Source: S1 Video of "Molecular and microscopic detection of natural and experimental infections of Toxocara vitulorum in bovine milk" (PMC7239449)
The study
The authors compare microscopy and PCR for finding larvae of the bovine roundworm Toxocara vitulorum in milk, using milk deliberately contaminated in the laboratory and colostrum/milk from buffaloes and cows. Eggs were taken from the uteri of adult female worms expelled by naturally infected buffalo calves, washed, and kept in distilled water at room temperature (28 ± 4 °C) for about 4 weeks.

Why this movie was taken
The eggs were checked periodically under an optical microscope during incubation, because they were to be the source of material for contaminating the milk. The movie accompanies the check at the end of the 28-day incubation. It is a single transmitted-light view without any stated stain or fluorescent marker; the two large rounded objects are eggs. The paper describes checking eggs at "100X", but does not state the magnification for this clip. There is no scale bar or printed clock, and the real frame interval is not given; many frames are repeats.

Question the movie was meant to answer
What is the condition of the eggs and their contents after incubation, and does anything change during the clip?

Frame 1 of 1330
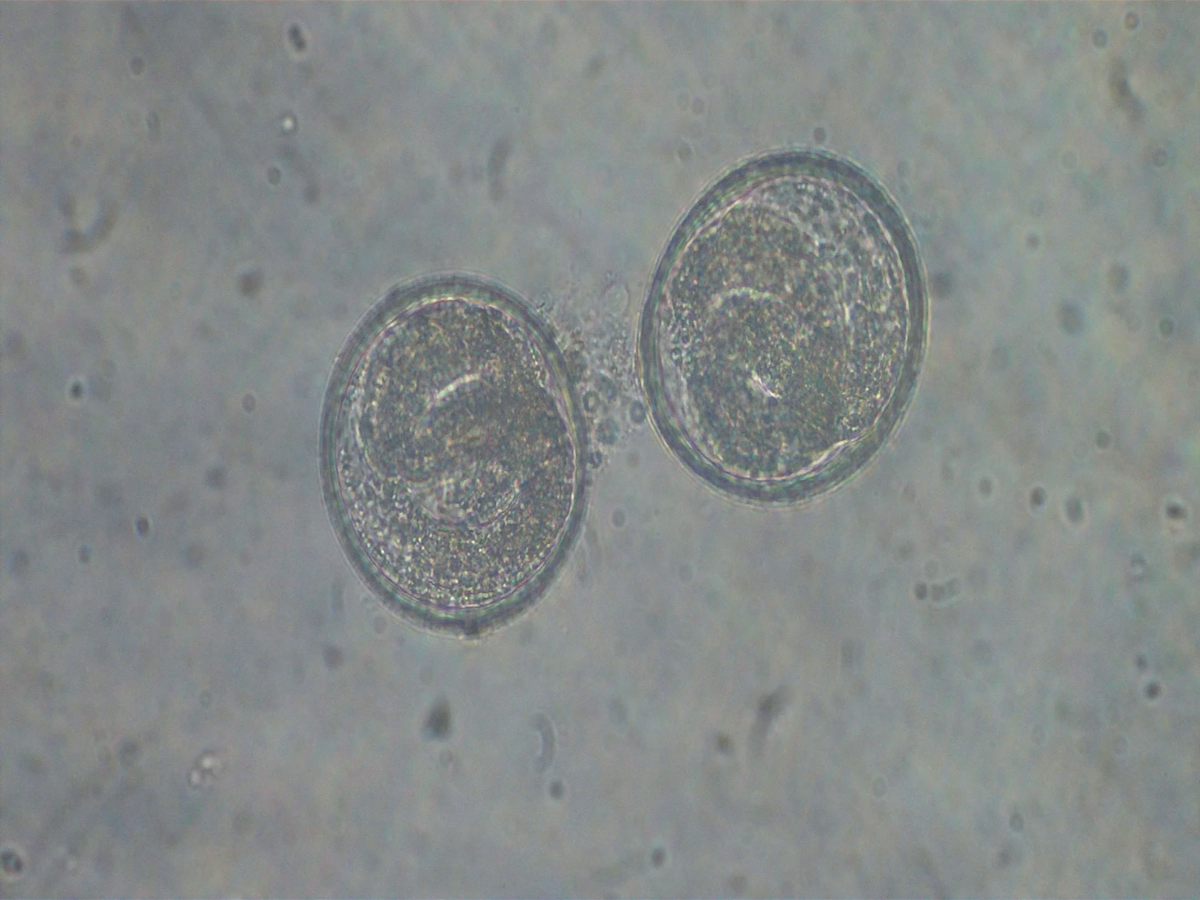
Each of these two *Toxocara vitulorum* eggs appears to have completed embryonation and now encloses a single folded larva. The granular contents are neither one undivided cell nor a cluster of blastomeres: curved, bright clefts run through them, most likely where one loop of the worm's body lies against another. Clearer, vesicle-filled space remains between the body and the inner shell lining, probably perivitelline fluid with leftover yolk or lipid. The granularity of the body itself probably reflects stored reserves, which a non-feeding larva must live on.

Both shells are thick, continuous and unhatched. In ascarid eggs generally, chitin and protein layers give mechanical strength, while an inner lipid layer limits water and solute passage but lets oxygen through; this lets embryos develop in plain water when it is warm and aerated. Known ascarid larvae moult inside the egg and wait there until a host swallows them; in *T. vitulorum*, larvae later reach calves through the dam's milk.

The clip tests whether these larvae are alive after 28 days. Form alone cannot settle that, since a dead larva can keep its coils for a while. Independent shifting of the body folds inside a stationary shell would be the telling evidence; this single frame cannot show it, nor the larval stage or infectivity.

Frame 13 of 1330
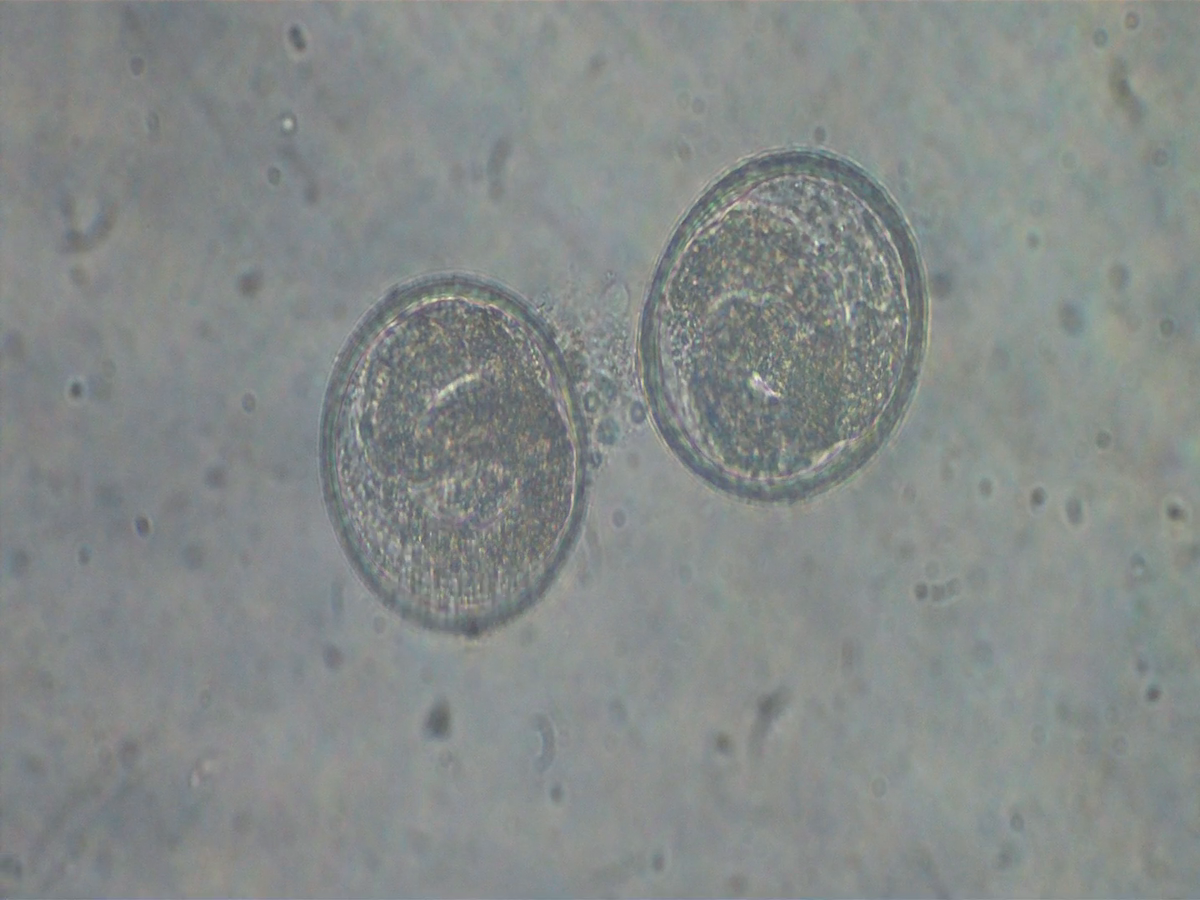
Neither larva has changed posture to the eye, although the larva in the egg with the short bright gap between folds may already be creeping. Its granules shift together by roughly 0.3% of the egg's length, turning slightly anticlockwise in this view, while its shell holds still. The shift in the neighbouring egg, which has a longer arched cleft, is smaller still, so both are close to the limit of what the image can show. In both eggs the clefts taken to mark where body loops meet keep their shape, and the vesicle-filled space around each body is not visibly redistributed. At the end of this interval the granules at one end of one egg smear into streaks together with the adjacent shell, so the whole egg is being carried there and no larva is sliding along its shell.

So small a change would not argue for death. Known ascarid larvae can wait a long time in the egg, and a non-feeding larva gains by moving little, since it cannot replenish its reserves. Both shells remain closed, so the larvae are still enclosed, with viability unresolved.

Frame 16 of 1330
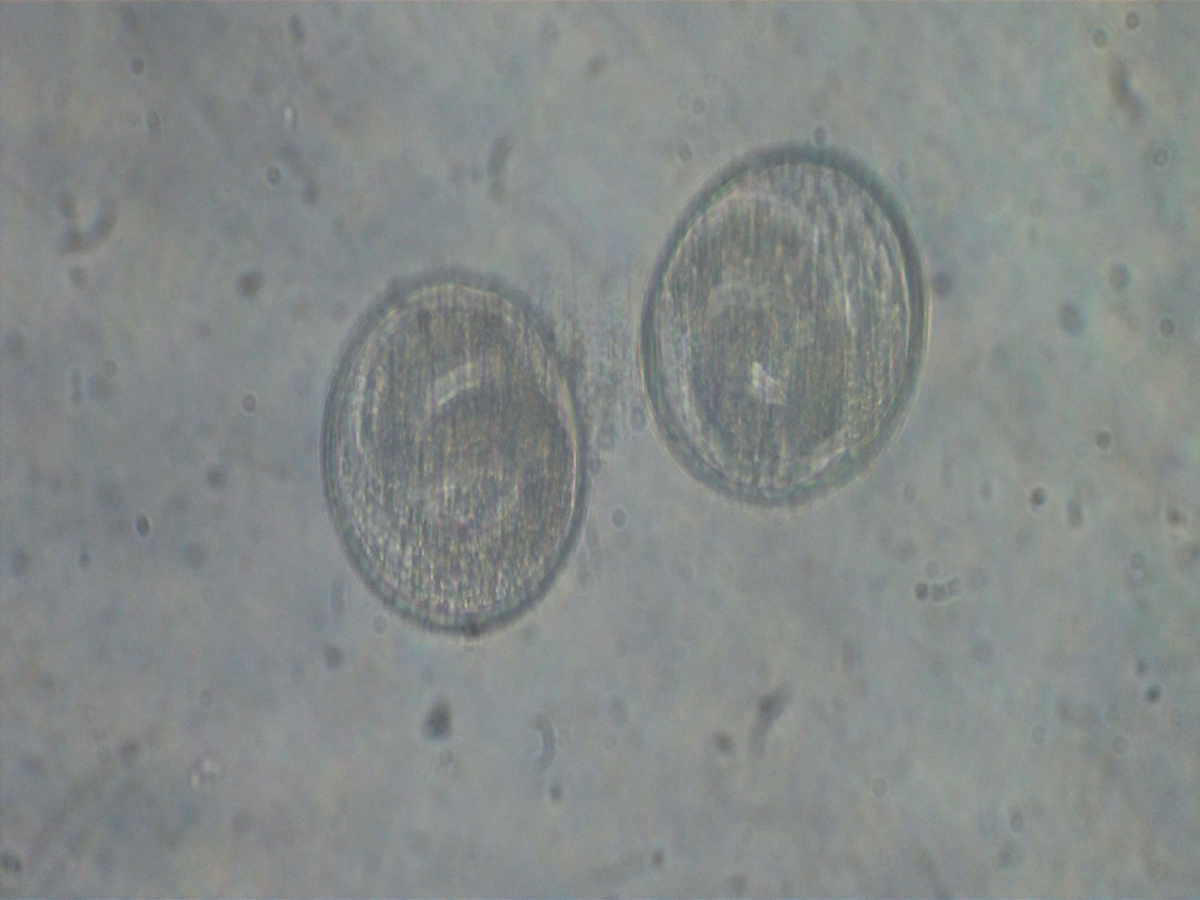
No movement of either larva's own can be read over this interval, because both eggs are being shaken. Both eggs, with the material lodged between them, streak along one shared direction, and the bright clefts between the presumed body loops broaden in both eggs at once. Opposite edges of each shell spread outward by similar amounts, as expected from a back-and-forth vibration and not from a net drift. Two larvae flexing independently would not do this, and they could not shake their shells and the outside material with them. A nudge of the slide or stage is the likeliest cause. Many specks elsewhere stay sharp, so the eggs and adhering material moved against a fixed background, probably of specks in the optics.

Within each shell, the folded body and the paler space around it keep the same broad arrangement, and both shells remain closed. The smear hides fine granules, so a small shift of either body could be missed, and viability remains unresolved.

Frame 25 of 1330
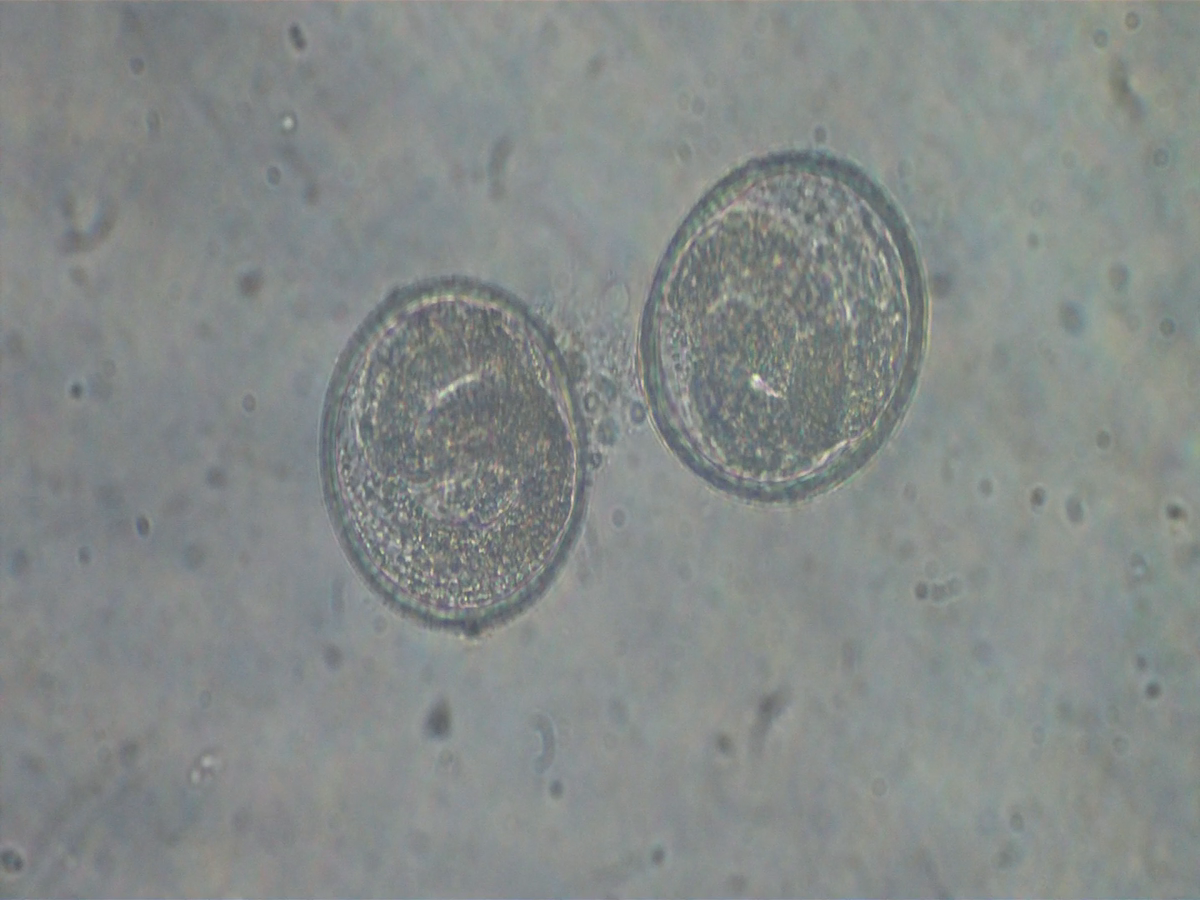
The larva in the egg with the short bright gap is sliding its coils inside a shell that has come back to rest, and its neighbour is not. As the shared smear fades, the outside vesicles and both shells return to where they were. The granules in the neighbouring egg return with them, but those in the gap egg do not: its loops have moved by about 0.7% of the egg's length relative to the shell and turned anticlockwise in this view. A jolt that shook both eggs alike should not leave one body displaced and the other in place, so body-wall muscle is the likeliest cause. Whether the jolt prompted the bout cannot be told.

The curved cleft in the neighbour and the short bright gap both stay recognisable, so the gap-egg larva is creeping through its coil and not changing its folding. The vesicle-filled pockets also persist, and neither shell has opened. The folds suggest a larva, but no head, tail or continuous cuticle can yet be traced. Independent movement of one body in a stationary shell is the first sign of life here.

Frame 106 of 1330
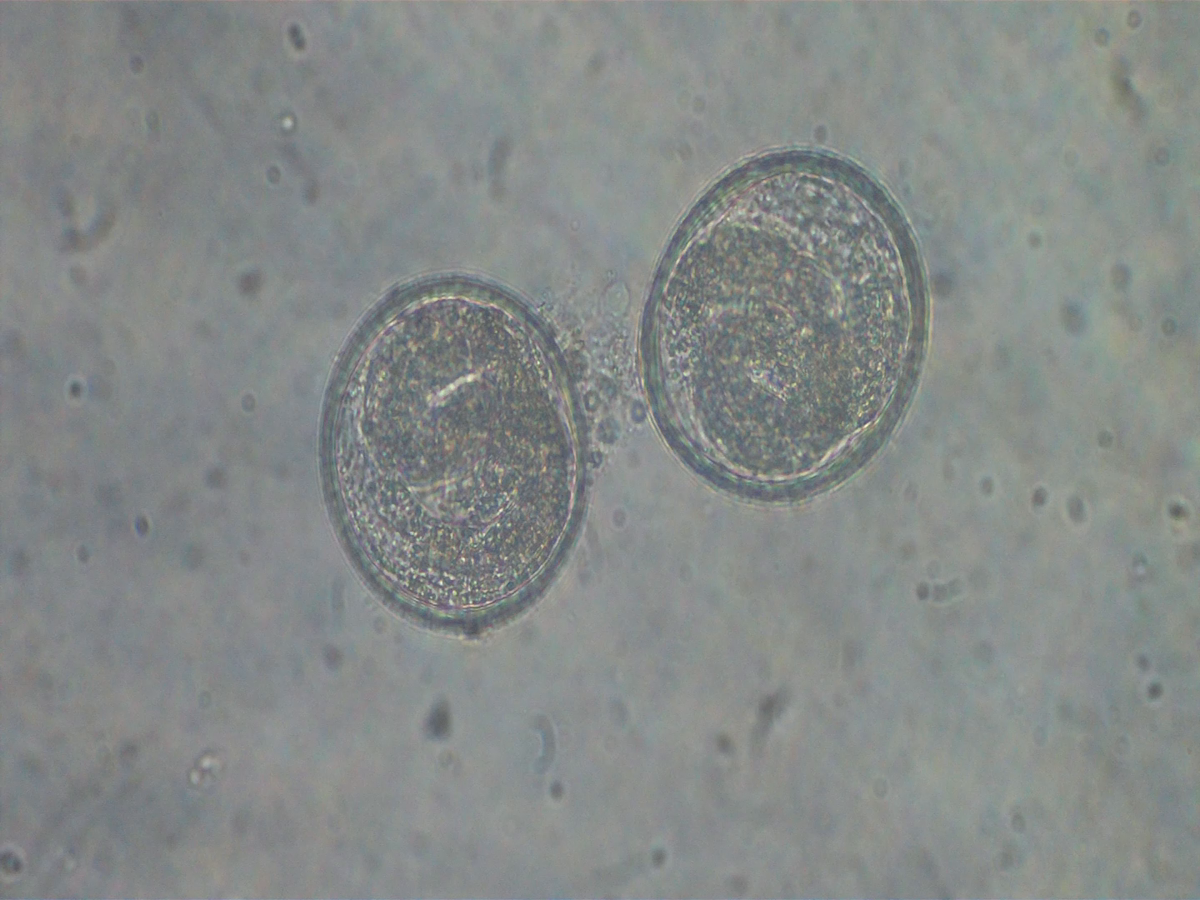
The larva in the egg with the short bright gap keeps sliding through its own coils, while its neighbour barely stirs. Its granules travel together along the loops, anticlockwise in this view, by about 2% of the egg's length in most places and about 5% along the flank away from the neighbour. The slide is fastest at first and slows later. As the loops pass one another, the gap fades step by step to a diffuse patch, and the curved margin between body and vesicle-filled pocket becomes easier to follow. In the neighbouring egg the granules shift by only about 0.5% of the egg's length, with slight changes in the clefts.

Focus sharpens early on and could alter how clefts look, but it would not carry granules along a curved path in one egg while both shells and the outside vesicles stay in place. Body-wall muscle, bending the worm against its pressurised body fluid, is the likely motor. In *Ascaris suum* tests, an egg holding a motile larva is scored as live (PMC12567136). By that standard this larva is probably alive after 28 days; infectivity is not tested.

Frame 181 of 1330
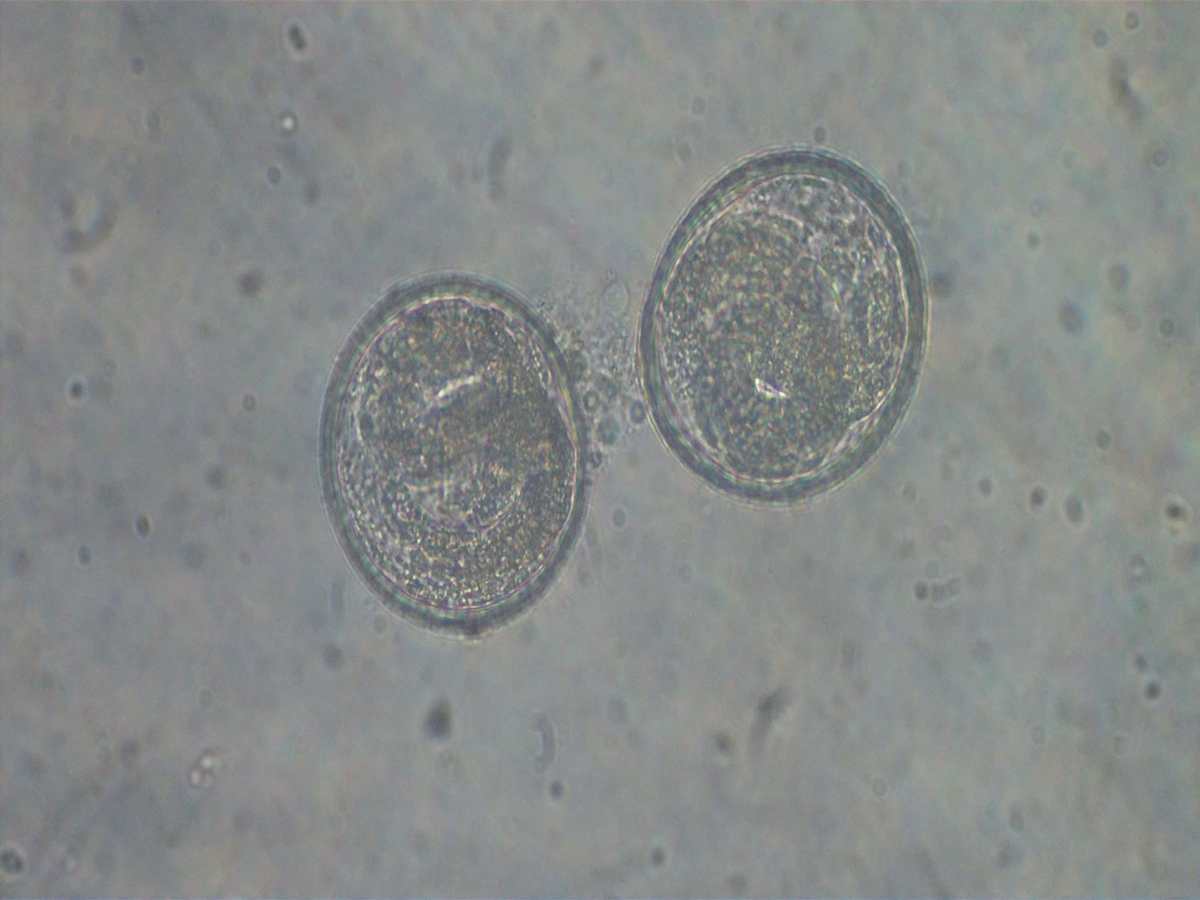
The larva in the egg with the diffuse patch goes on shifting inside its closed shell, but more slowly and less evenly than before. The patch persists through the first half of the interval, then tightens into a compact bright gap, as if two loops had separated again or rolled into a different alignment. Meanwhile the curved body margin facing the vesicle-filled pocket breaks up, and vesicles become easier to see along that flank. Its granules travel by about 1% of the egg's length, mostly in the same sense as before, though some inner loops turn back. In the neighbouring egg the movement is less than half of this, and its clefts change only a little.

Slow bending by body-wall muscle would produce this, with fluid and vesicles filling the space a loop vacates. Both eggs and the outside vesicles shift slightly together in the second half, and the focus changes a little, so part of the gap's tightening may be optical. However, the gap egg does not regain its earlier arrangement: its granule pattern is largely new although its shell looks much the same.

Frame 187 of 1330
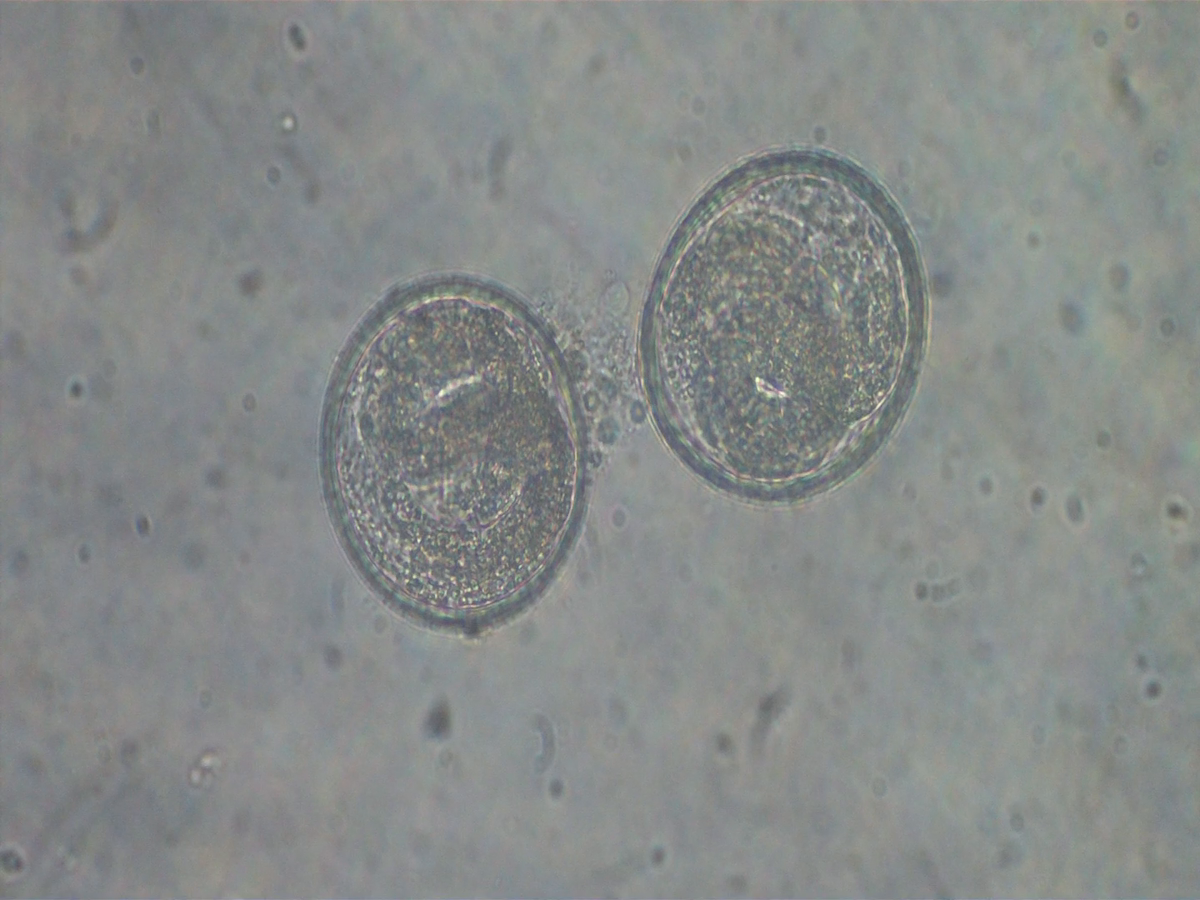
Neither larva visibly changes posture over this short interval. The compact gap between loops in one egg and the bowed cleft in the other keep their outlines and their positions relative to the shells, and the vesicle-filled pockets hold their shape. The granules of both bodies stay within about 0.1% of the egg's length of where they were, too little to count as body movement.

The larva in the gap egg is therefore pausing, or moving too slowly to register across so few frames. A resting body wall could hold a fold without visible motion, and a pause between bouts would spare the larva's reserves. Its neighbour has yet to show a convincing movement, and a dead larva wedged against its shell could look the same, so this brief stillness says nothing about whether that one is alive. Both shells remain closed.

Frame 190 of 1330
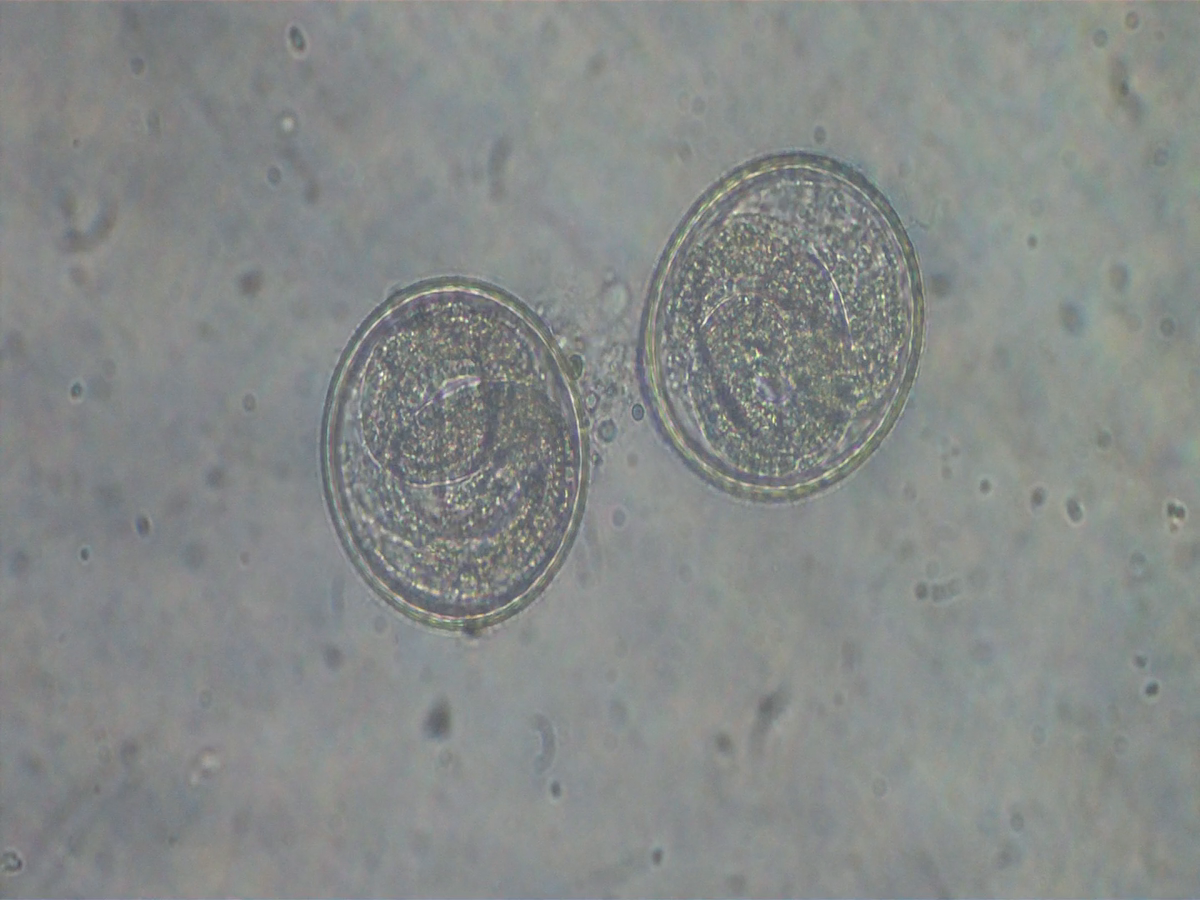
Both eggs now show much more clearly that each holds a coiled larva, but no larval movement can be read while the view shifts to another depth. Within a few frames both shells change their edge appearance and the vesicles between the eggs sharpen together. At this level, smooth arcs bound granule-filled body loops. In one egg a rounded lobe, either a body end or a tight bend, nests against an outer loop. In the other, an arched margin lies inside a longer curve along the flank. Such continuous contours fit a cuticle-covered worm folded over itself, and strengthen the provisional reading of embryonation, although head and tail still cannot be told apart. The densely granular body probably still carries ample reserves.

The short gap between folds turns diffuse here through refocusing, so the sharpness of that gap is a poor guide to movement by itself. The earlier evidence for a live larva in this egg rests instead on granules travelling along its loops while the shell stayed still. The condition of its neighbour is still open.

